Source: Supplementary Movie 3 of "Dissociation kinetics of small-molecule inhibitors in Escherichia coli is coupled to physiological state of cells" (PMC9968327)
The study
The authors examine how small-molecule inhibitors that bind DNA interact with their target inside living Escherichia coli, and how this relates to gene expression and cell growth. Their main model compound is the fluorescent DNA binder Hoechst 33342; other DNA-targeting antimicrobial drugs are also tested.

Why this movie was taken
It applies the single-cell assay to berenil, a commercially available DNA-targeting drug. E. coli K-12 NCM3722 carrying mCherry under the Ptet promoter, with the repressor TetR made constitutively, were incubated with 30 µg/mL berenil for 4 h. They were then placed on a fresh MOPS minimal-medium 1.5% agarose pad with glucose, NH4Cl and 100 ng/mL aTc, the inducer of Ptet; berenil is not listed among the pad's contents. Single panel: grey is phase contrast, with cells dark; red is mCherry, reporting expression of the induced gene. Berenil itself is not shown in any colour. 60× objective, 37 °C. Printed clock 0 to 280 min, 15 frames (about 20 min apart if evenly spaced). Scale bar 10 µm.

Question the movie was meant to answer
After berenil exposure, what does each individual cell do over time in terms of growth and mCherry expression?

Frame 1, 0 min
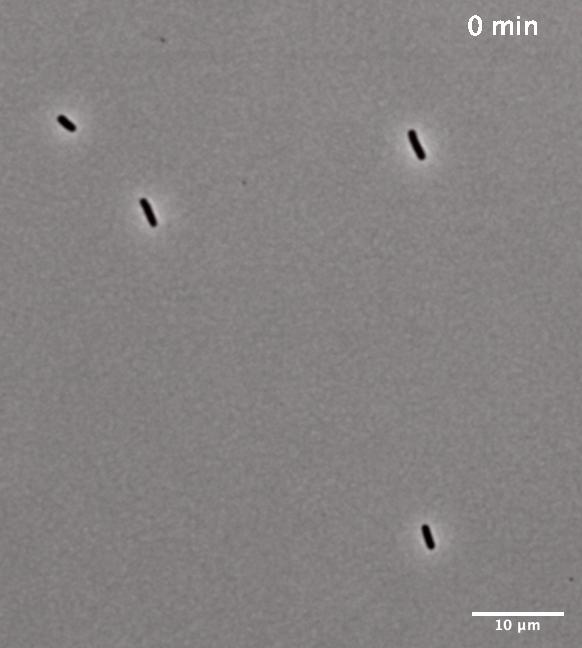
Four isolated E. coli cells have just moved from berenil to a drug-free pad that supplies glucose and ammonium for growth and aTc for induction. In each cell, constitutively made TetR sits on the Ptet operators and blocks mCherry transcription. aTc diffuses in, binds TetR and releases it from DNA, so RNA polymerase can transcribe the gene. Fluorescence then needs translation and chromophore maturation, which takes tens of minutes, so mCherry reports the whole path from DNA to protein.

Berenil is known from other work to bind the minor groove of AT-rich DNA, where it can hinder transcription and replication. Whether a cell recovers probably depends on how much drug remains on its chromosome and how fast export and growth-driven dilution remove it. Expression and growth could therefore reinforce each other, and cells with the same treatment might diverge.

At present no cell shows detectable mCherry, as expected for a promoter that was repressed until now; this says nothing yet about drug inhibition. All four are intact, phase-dark rods, roughly 2.5–3.5 µm long, without filamentation or obvious lysis. Their dense cytoplasm suggests that the envelopes have held, but one frame cannot tell a growing cell from an arrested or dead one.

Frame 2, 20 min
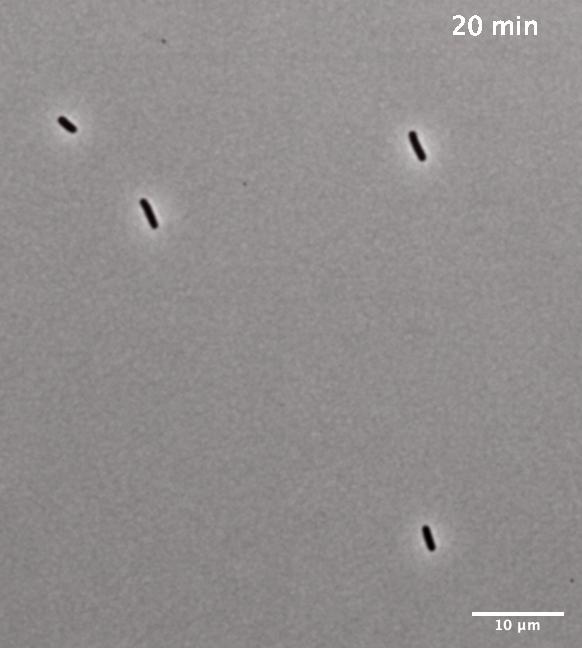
The four cells have scarcely grown in their first 20 minutes off the drug: each rod has kept its length to within measurement error, and none has begun to constrict. From other work, untreated cells of this strain in glucose minimal medium grow at about 0.83 per hour, a doubling in some 50 minutes (PMC8406135), so an unhindered cell should have lengthened by about a third, which would be easy to see here. Biosynthesis is therefore strongly slowed in all four, probably because berenil retained on the chromosome still limits transcription or replication. A lag caused by transfer to the pad is less likely: in the paper's Hoechst movie, on the same pad medium, a lineage with no visible drug enlarges by about a quarter in its first 20 minutes. That is not a matched untreated control, however.

mCherry remains undetectable in every cell. That is weaker evidence of inhibition than the missing growth, because aTc entry, synthesis and chromophore maturation could still account for the delay. The cells stay phase-dark, with no sign of lysis, so arrest with later recovery remains possible.

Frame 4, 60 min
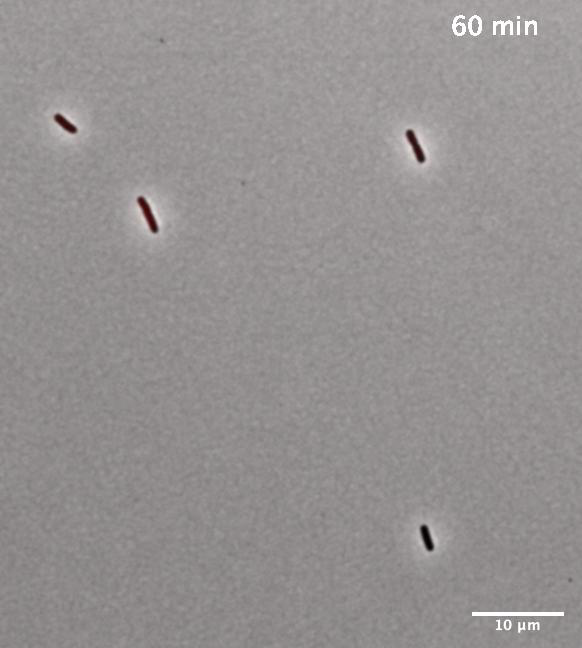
The four cells have split into two states: three are resuming gene expression and growth, while the cell farthest from the others remains arrested. mCherry is faintly detectable by 40 min, most clearly in the longer cell of the neighbouring pair, and by 60 min it is evident in three cells. Their induction pathway therefore works from TetR release to mature protein. The same three cells are lengthening, by roughly a fifth in the pair and about a tenth in the third. That is well below the known drug-free rate, and none has divided. The third cell, however, has begun to narrow near midcell, to about four-fifths of its width; although it grows slowest it has started to constrict first, perhaps because its chromosome was already replicated when the drug stopped it.

The fourth cell shows neither mCherry nor measurable elongation. Since all four share the pad and aTc, slow maturation alone no longer explains its silence. It probably retains more berenil on its chromosome, although prior death or poor energy status would look the same; its phase-dark body argues only against lysis. The pairing of expression with growth fits the proposed feedback, in which synthesis supports export and dilution of the drug, but does not establish which recovered first.

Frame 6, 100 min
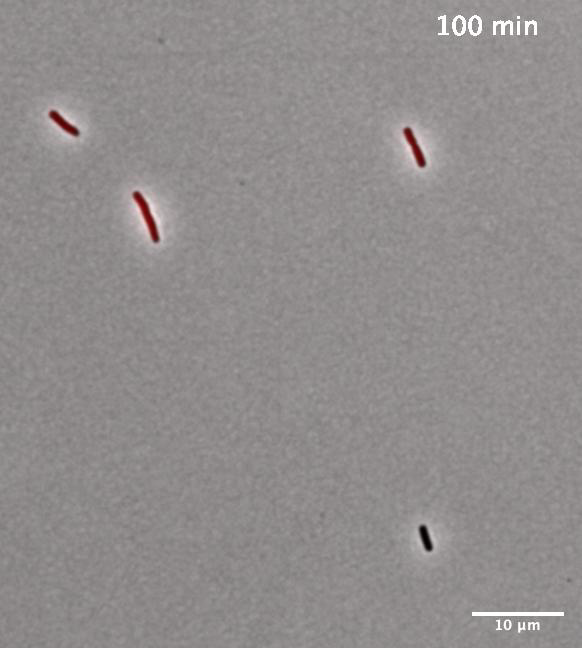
The three recovering cells now make mCherry faster than growth dilutes it: their signal rises steadily through 80 and 100 min while their volume increases, so induction is sustained. Between 60 and 100 min the neighbouring pair lengthens by roughly 40% and the third cell by just over a fifth, corresponding to doubling times of about 75–90 min and 140 min. Growth is speeding up, and the pair gains more than a fifth in the last 20 min alone. That is close to what the lineage with no visible drug achieves on the same medium in the paper's Hoechst movie, a doubling in about 65–70 min. The third cell still lags, probably because it keeps more berenil.

That slower cell becomes about as bright as the pair, so reporter level does not simply track growth rate; slower dilution can help mCherry accumulate. Division is also uncoupled from elongation. The longest cell reaches about 6 µm without a clear constriction, whereas the third keeps the shallow midcell waist it had at 60 min without deepening it. Chromosome replication, segregation or septum synthesis may still be impaired, though DNA is not imaged here.

The fourth cell remains intact but has neither lengthened nor made detectable mCherry. Its continued silence makes a brief lag less likely, but persistent drug arrest and death remain indistinguishable.

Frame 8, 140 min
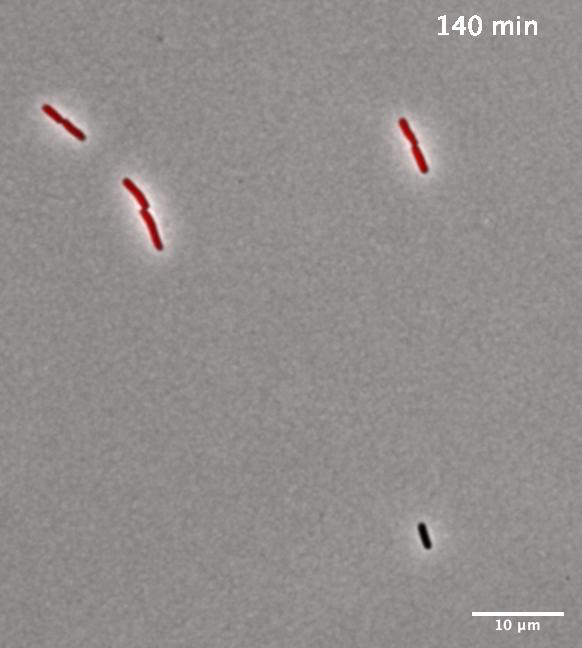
The three mCherry-positive cells have progressed from recovering growth to division. At 120 min each is narrowed near midcell, most in the third cell, whose waist has been present since 60 min and now deepens, and least in the shorter cell of the pair. By 140 min all three pinch sharply. In the longest cell the two halves sit offset, so its daughters have probably separated; in the other two, phase contrast cannot show whether the septum has closed. Division at midcell makes it likely that each has replicated and segregated its chromosome, since nucleoid occlusion and the SOS response are known to block septation over unsegregated or damaged DNA. This weakens my earlier suggestion of a lasting segregation defect, although the longest cell began to constrict at about 7 µm and reached nearly 9 µm, against 6–7 µm in the others.

All three lengthened by about 40–45% in 40 min, a doubling time near 75 min. The formerly slow third cell has caught up, consistent with continuing loss of berenil, and it is now the brightest of the three although no neighbour adds light to it. mCherry brightens despite this faster dilution, so synthesis has also risen.

The fourth cell remains short, dark and unchanged, making the contrast in fate sharper without explaining it.

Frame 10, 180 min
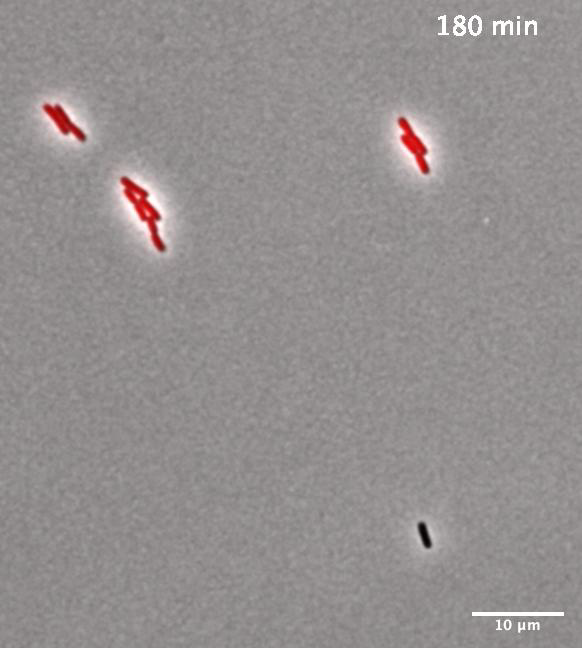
The recovering lineages have completed division, and the longest has gone through a second round, so its excess length is being cut into normal-sized cells. In the other two lineages the daughters now slide alongside each other while their outer ends stay nearly fixed, which shows that the septa left uncertain at 140 min have closed. The daughters are elongating against each other, and without room to push outward they slip past at the new poles.

The roughly 9 µm cell has yielded what look like four cells of about 3–3.7 µm. Two divisions within about one doubling time mean its length had run ahead of septation, probably with several chromosomes ready to be partitioned.

Cell area in each lineage rises about 40–55% in 40 min, a doubling time of roughly 65–75 min. That is now about the rate of the lineage with no visible drug on the same medium in the paper's Hoechst movie, so growth has largely recovered to what the pad supports. mCherry brightens again, though crowded neighbours add some light, and the third lineage stays the brightest.

The fourth cell remains unlabelled and unchanged after three hours; dormancy and death still look alike.

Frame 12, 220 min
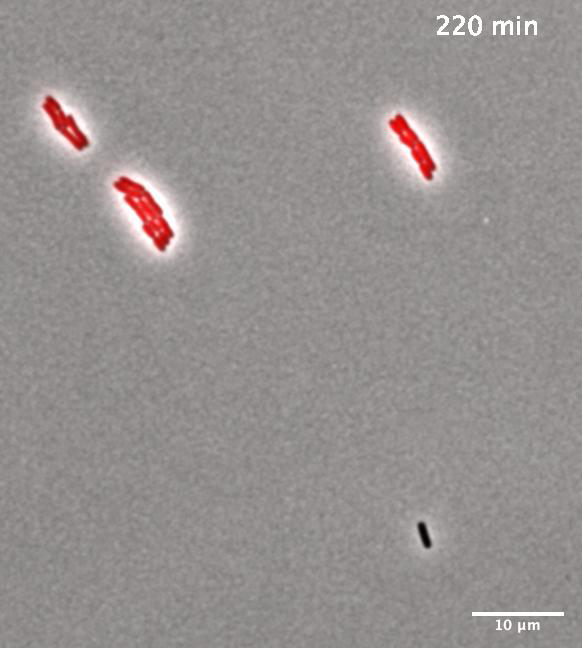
The recovered lineages have turned one-time recovery into steady colony growth. Two of them now appear to hold four cells each, the largest six to eight, and no descendant visibly falls back into arrest. Daughters elongating in the thin layer under the agarose slide past one another until they lie two or three abreast, so the staggered chains of 180 min become compact blocks. The largest lineage bows as its rods push along their long axes.

The area covered by cells rises roughly 50–60%, a doubling time near 65 min, while mCherry stays bright, so synthesis at least keeps pace with dilution. Since transfer, growth alone should have diluted any retained berenil about fourfold or more. The rate now matches that of the lineage with no visible drug on the same medium in the paper's Hoechst movie. Residual drug therefore probably no longer limits these lineages; the pad itself may explain why they remain slower than the 50 min doubling reported for this strain (PMC8406135).

The fourth cell remains intact, unlabelled and the same length while its neighbours complete about two divisions, so even slow growth is unlikely.

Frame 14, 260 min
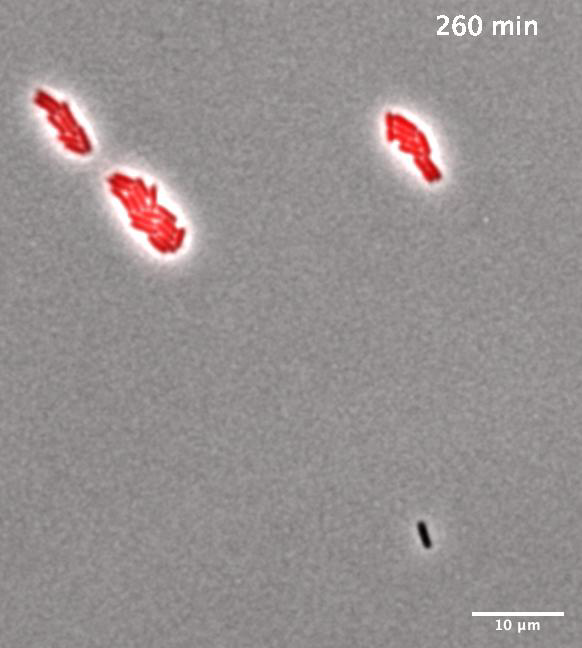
The three recovered lineages keep proliferating, and each chain of rods is turning into a two-dimensional microcolony. The longest-cell lineage now holds roughly 12 or more cells and the other two about six to eight each. Rods pushing end to end are compressed until some buckle and swing sideways, as in the third lineage, which zigzags at 240 min and is a broader block by 260 min. The colonies therefore gain proportionally more width than length.

Colony area rises by roughly 50–60%, a doubling time of about 60–65 min. The pace is little changed from the previous 40 min, so growth looks steady.

Every descendant stays mCherry-positive, and in the smaller lineage of the original pair the signal per area of cell rises only slightly, so synthesis now roughly balances dilution. The third lineage looks brighter than this similarly sized one. It was already the brightest as a lone cell at 140 min, so crowding is not the explanation; expression level probably varies between lineages and is carried through several divisions.

The fourth cell still neither grows nor expresses mCherry. Its siblings in treatment have produced colonies, but whether it is dormant or dead remains unresolved.

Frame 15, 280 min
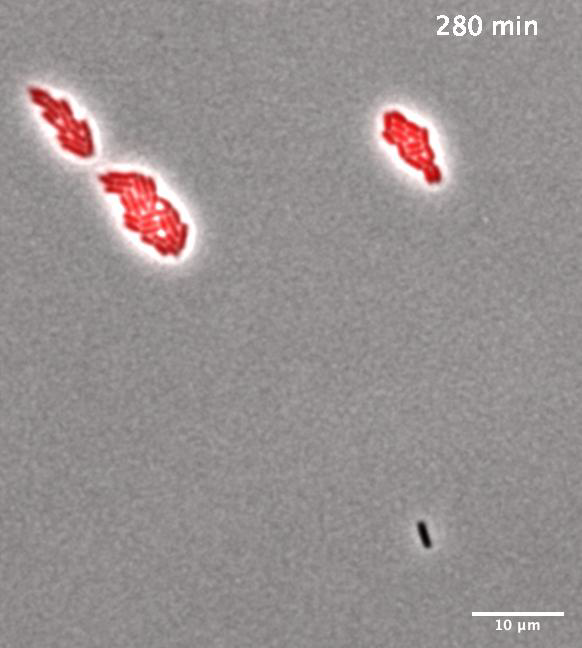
The three recovered lineages are still expanding, and the treated cells end the movie in two stable states: growing and expressing, or silent. Colony outlines enlarge by roughly 20–30% in 20 min, which fits continued growth at a doubling time near one hour. In the largest microcolony, groups of rods pushing in different directions now meet at steep angles. Small gaps open where they cannot pack side by side.

All descendants retain mCherry, but cells at the edges and inside the colonies look a little dimmer than at 260 min. Total mCherry per colony rises only about 11–14%, less than colony area, so dilution may be starting to outpace synthesis, perhaps as aTc weakens or crowding limits oxygen for chromophore maturation. A slight softening of focus, seen also in the silent rod, may contribute.

The fourth cell has neither elongated nor expressed visible mCherry in 280 min. All-or-none pairing of expression and growth fits feedback between synthesis and drug loss. In the paper's Hoechst movie, similarly, the visibly drug-loaded cell does not grow while the lineage with no visible drug does. Four cells without a berenil signal still cannot prove that feedback, nor separate dormancy from death.

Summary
In these E. coli, aTc releases TetR from Ptet, so mCherry reports whether the path from transcription to mature protein works. Berenil is known to bind AT-rich DNA and can obstruct transcription and replication; export and growth-driven dilution would probably relieve this.

At 0–20 min off the drug, all four cells are unlabelled and barely growing. By 60 min three have induced mCherry and begun lengthening, and the slowest of them already shows a shallow midcell waist. Between 60 and 100 min doubling times are about 75–90 min in the pair and 140 min in that third cell; they shorten to roughly 75 min by 140 min, as mCherry rises and all three constrict sharply. By 180 min their divisions are complete, and the longest cell, having reached nearly 9 µm, has divided twice. From then on growth is steady, with a doubling time near 65 min, about the rate of a lineage with no visible drug on the same medium in the paper's Hoechst movie. Sliding and buckling rods build mCherry-positive microcolonies.

The fourth cell stays intact, unlabelled and unchanged in length for 280 min. Feedback between synthesis and drug loss could produce this split, but berenil is not imaged, so that mechanism remains a guess.

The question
After berenil exposure, each cell takes one of two courses: three of four express mCherry, grow and divide after a delay, and one does neither. The movie answers this clearly for these cells. The 0 min frame shows their common unlabelled start, 60 min the split, 140 min division, and 220–280 min microcolonies beside the silent rod.

It answers only partly for the population. Four cells cannot give fractions or exclude intermediate states, and 20 min sampling does not show whether expression or growth resumed first. The Hoechst movie, where a lineage with no visible drug grows at once, makes a simple pad lag unlikely. Without matched untreated cells or a berenil signal, though, neither the delay nor the silence can be firmly attributed to retained drug.

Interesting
1. Septation and elongation recover out of step. The longest cell began to constrict only at about 7 µm, reached nearly 9 µm, then divided again within about 40 min, whereas the slow third cell held a shallow waist from 60 to 100 min before it deepened. Elongation may have recovered before replication or septation, perhaps through SOS-induced SulA. The timing is fairly clear, the cause speculative. Nucleoid, FtsZ and SOS reporters in treated and untreated cells, with a sulA deletion, would test it.

2. The silent cell keeps its shape and dark phase contrast for 280 min. It could be dormant, or dead with an intact envelope. I am confident that it neither grew nor visibly expressed mCherry, not of its viability. Longer imaging, a membrane-potential dye and propidium iodide would help, although propidium iodide may compete with berenil for DNA. Efflux-mediated positive feedback is known to split this strain into growing and non-growing cells under another toxic compound, the protonophore CCCP (PMC8406135), so an efflux mutant would also be informative.

3. The initially slowest recovering cell caught up in growth and by 140 min was the brightest, a lead its descendants kept. Recovery may be graded even though fate looks all-or-none, with slower dilution first aiding mCherry accumulation. Confidence is moderate: crowding cannot explain the lead of a lone cell, but there is only one such lineage. Tracking many lineages with a constitutive second reporter and a fluorescent drug such as Hoechst would test it.

